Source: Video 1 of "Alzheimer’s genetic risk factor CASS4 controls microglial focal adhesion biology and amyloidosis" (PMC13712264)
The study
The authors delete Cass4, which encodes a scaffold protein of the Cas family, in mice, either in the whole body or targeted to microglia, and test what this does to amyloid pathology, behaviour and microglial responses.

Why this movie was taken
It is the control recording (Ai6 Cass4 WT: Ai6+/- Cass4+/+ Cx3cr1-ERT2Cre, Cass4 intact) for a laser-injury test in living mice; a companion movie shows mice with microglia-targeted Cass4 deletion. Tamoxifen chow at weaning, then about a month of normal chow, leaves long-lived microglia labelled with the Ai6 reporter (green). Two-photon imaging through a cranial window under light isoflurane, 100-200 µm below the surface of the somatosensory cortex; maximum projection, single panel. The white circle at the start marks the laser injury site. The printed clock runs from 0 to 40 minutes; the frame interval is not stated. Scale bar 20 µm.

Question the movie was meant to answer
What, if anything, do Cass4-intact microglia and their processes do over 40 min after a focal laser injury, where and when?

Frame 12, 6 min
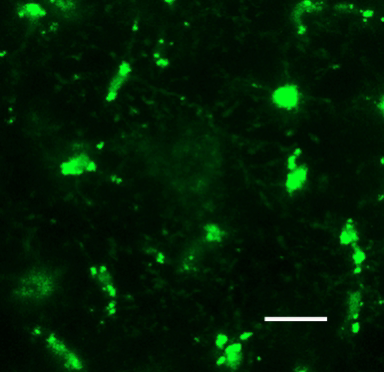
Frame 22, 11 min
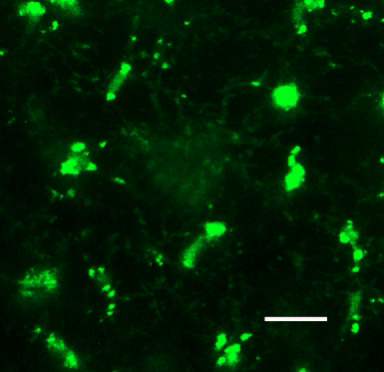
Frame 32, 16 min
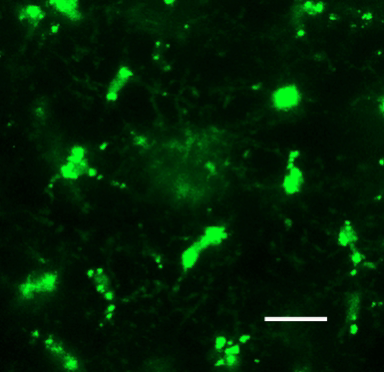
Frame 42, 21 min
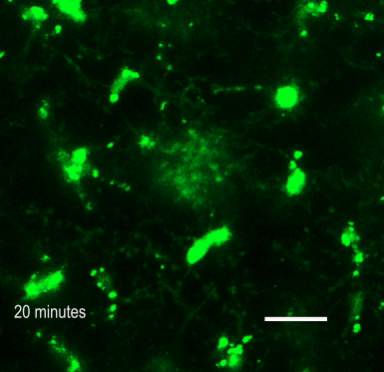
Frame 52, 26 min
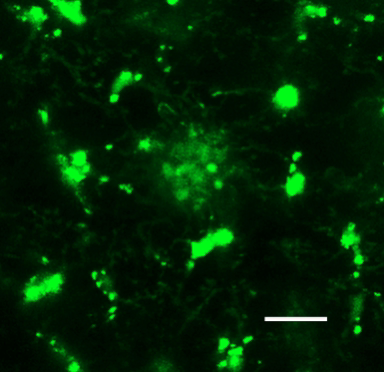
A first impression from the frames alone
A blob separates from the clumpy cell and follows a chain of puncta outward. Seen: a bright bump on the wound-facing edge of the clumpy cell at 5-11 min is separate by about 14 min. It then lies progressively farther out, clearest at 19-33 min, and largely stalls afterwards. The more distal cluster also shifts outward by several µm and changes from a pair to about six small beads at 19 min, then to a compact rosette and later a spaced row. Inference: two puncta groups moving in the same general direction suggest a shared route, such as beads along a dim process extending toward the injury, cytoplasm shed or pinched into fragments, or vesicle-like cargo. The stall near the time the wound signal plateaus is suggestive only. Focus change along a beaded oblique process is a serious alternative.

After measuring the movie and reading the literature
Beads move outward along one microglial cell's processes
After a laser burn in living mouse cortex, bright beads of one microglial cell moved outward by about 6-11 micrometres, one of them shifting between its neighbours, which fits movement along a faint existing process and not shedding of fragments; that the wound causes it is untested.

What could not be tested comes first. The movie has no pre-injury frames, z planes or organelle label, and only one control movie exists. Whether the burn causes the motion, and what the beads are, stays open. The claim concerns one cell.

In that cell, left of the wound, bright beads move outward. Only about 40 of the 80 frames are distinct, but tracks are smooth before and after registration. All four groups tracked move outward. An edge bump ends 8.8 um from its start, a small bead leaving at about 13 min covers 6.3 um, the distal group advances several um, and a bead in a second lane covers 10.7 um. Local tissue drift is 1-2 um.

The first reading needs corrections. The large blob is clearly free only by 23-25 min. The stall is not shared: one distal bead moves on at 34-37 min after the blob stops. The six-bead rosette appears in one image, probably a motion ghost by eye, although a two-copy fit did not discriminate.

Do beads travel within a process, or does the process carry them? From f30 to f46 the small bead's gap to the blob grew from 3.1 to 6.7 um while its gap to the lead shrank from 8.0 to 4.4 um. That bead moved relative to both neighbours. Against this, blob and lead kept about 11 um apart over the same frames, as an extending process would give. A mixture is plausible.

Were beads shed? A faint ridge joins them. Scanning angles from the cell edge, the lane direction is a local maximum at 30 degrees before the blob leaves. The ridge is weak: 1.75% of random segments match it early, 3-5% late and 6% beyond the lead bead. Shedding is unlikely but not excluded outright.

Wound direction is weakly supported. The lane points to the lower rim, not the circle. In de-duplicated windows near the wound, fast radial moves were 7 inward and 1 outward of 98 in control, and 3 and 2 of 124 in the mutant movie. A stricter earlier census found no inward excess, but it missed the lane beads. No Cass4 effect is claimed.

The paper reports process convergence and area, not beads. Its Fig. 6 could not be opened. The nearest opened work shows Rab5 endosomes entering target-facing branches in zebrafish microglia while lysosomes stay in the soma. What remains new is the adult mouse laser-burn setting and the serial motion of large beads: a modest lead.

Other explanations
1. Forward extension of a beaded process carrying its beads (about 25%). FOR: control processes converge on the wound; blob-lead spacing constant at 10.8-11.6 um, f30-f46. AGAINST: the small bead moves relative to both neighbours in that interval, and the blob stops while the lead moves on. A mixture is plausible.

2. Focus change along an oblique beaded process (about 7% as sole cause). FOR: cells enter and leave focus; local shifts reach 4-6 px; no z data to test it directly. AGAINST: smooth lateral motion for 10-20 min; fixed objects do not slide in a projection.

3. Shed fragments or extracellular vesicles (about 3%). FOR: blob ends isolated. AGAINST: ridge between beads and motion along one line; the ridge is faint, so not excluded outright.

4. Tissue drift: left-side local motion about 1-2 um against 6-11 um. Rejected as main cause.

5. Motion ghost at f38: favoured by eye, not by the fit.

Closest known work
Nearest, PMC9674339 (opened, passages): in zebrafish microglia a Rab5 endosome cloud, following the centrosome, moves into the branch facing an apoptotic neuron; Lamp1 lysosomes stay in the soma and phagosomes move inward. Same: outward traffic into a responding branch within minutes. Left as new: adult mouse cortex after a laser burn, large bright beads moving one after another; their identity is unknown.

PMC4424843 (opened, passages): mouse cortex laser injury; nearest microglia thicken bulbous endings and spread processes to the injury, mean peak speed about 4.5 um/min in LPS-primed cells, lower than controls. Tips, not internal beads.

PMC8973892 and PMC10624656 (opened, passages): autofluorescent lysosomal granules in microglia of young mice; a candidate bead identity. No injury-directed motion in the passages read.

PMC10507162 (search result only): microglial mitochondria after nerve crush; not opened.

ZsGreen aggregation is recalled, not found in searches.

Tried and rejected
A long-track linker and strict census missed or broke the lane tracks, so they are not counted as negatives, though taken at face value both showed no general inward flow (1 of 42 inward, 0 outward near the control wound). The overlapping-window census (18 in, 2 out) re-counted beads and is replaced by the de-duplicated one (7 in, 1 out of 98). Backward tracking of the lead bead switched identity at the merge, so its 14 um is not used. The two-copy ghost fit did not discriminate. Mutant kymographs used hand-chosen lanes with fading signal.

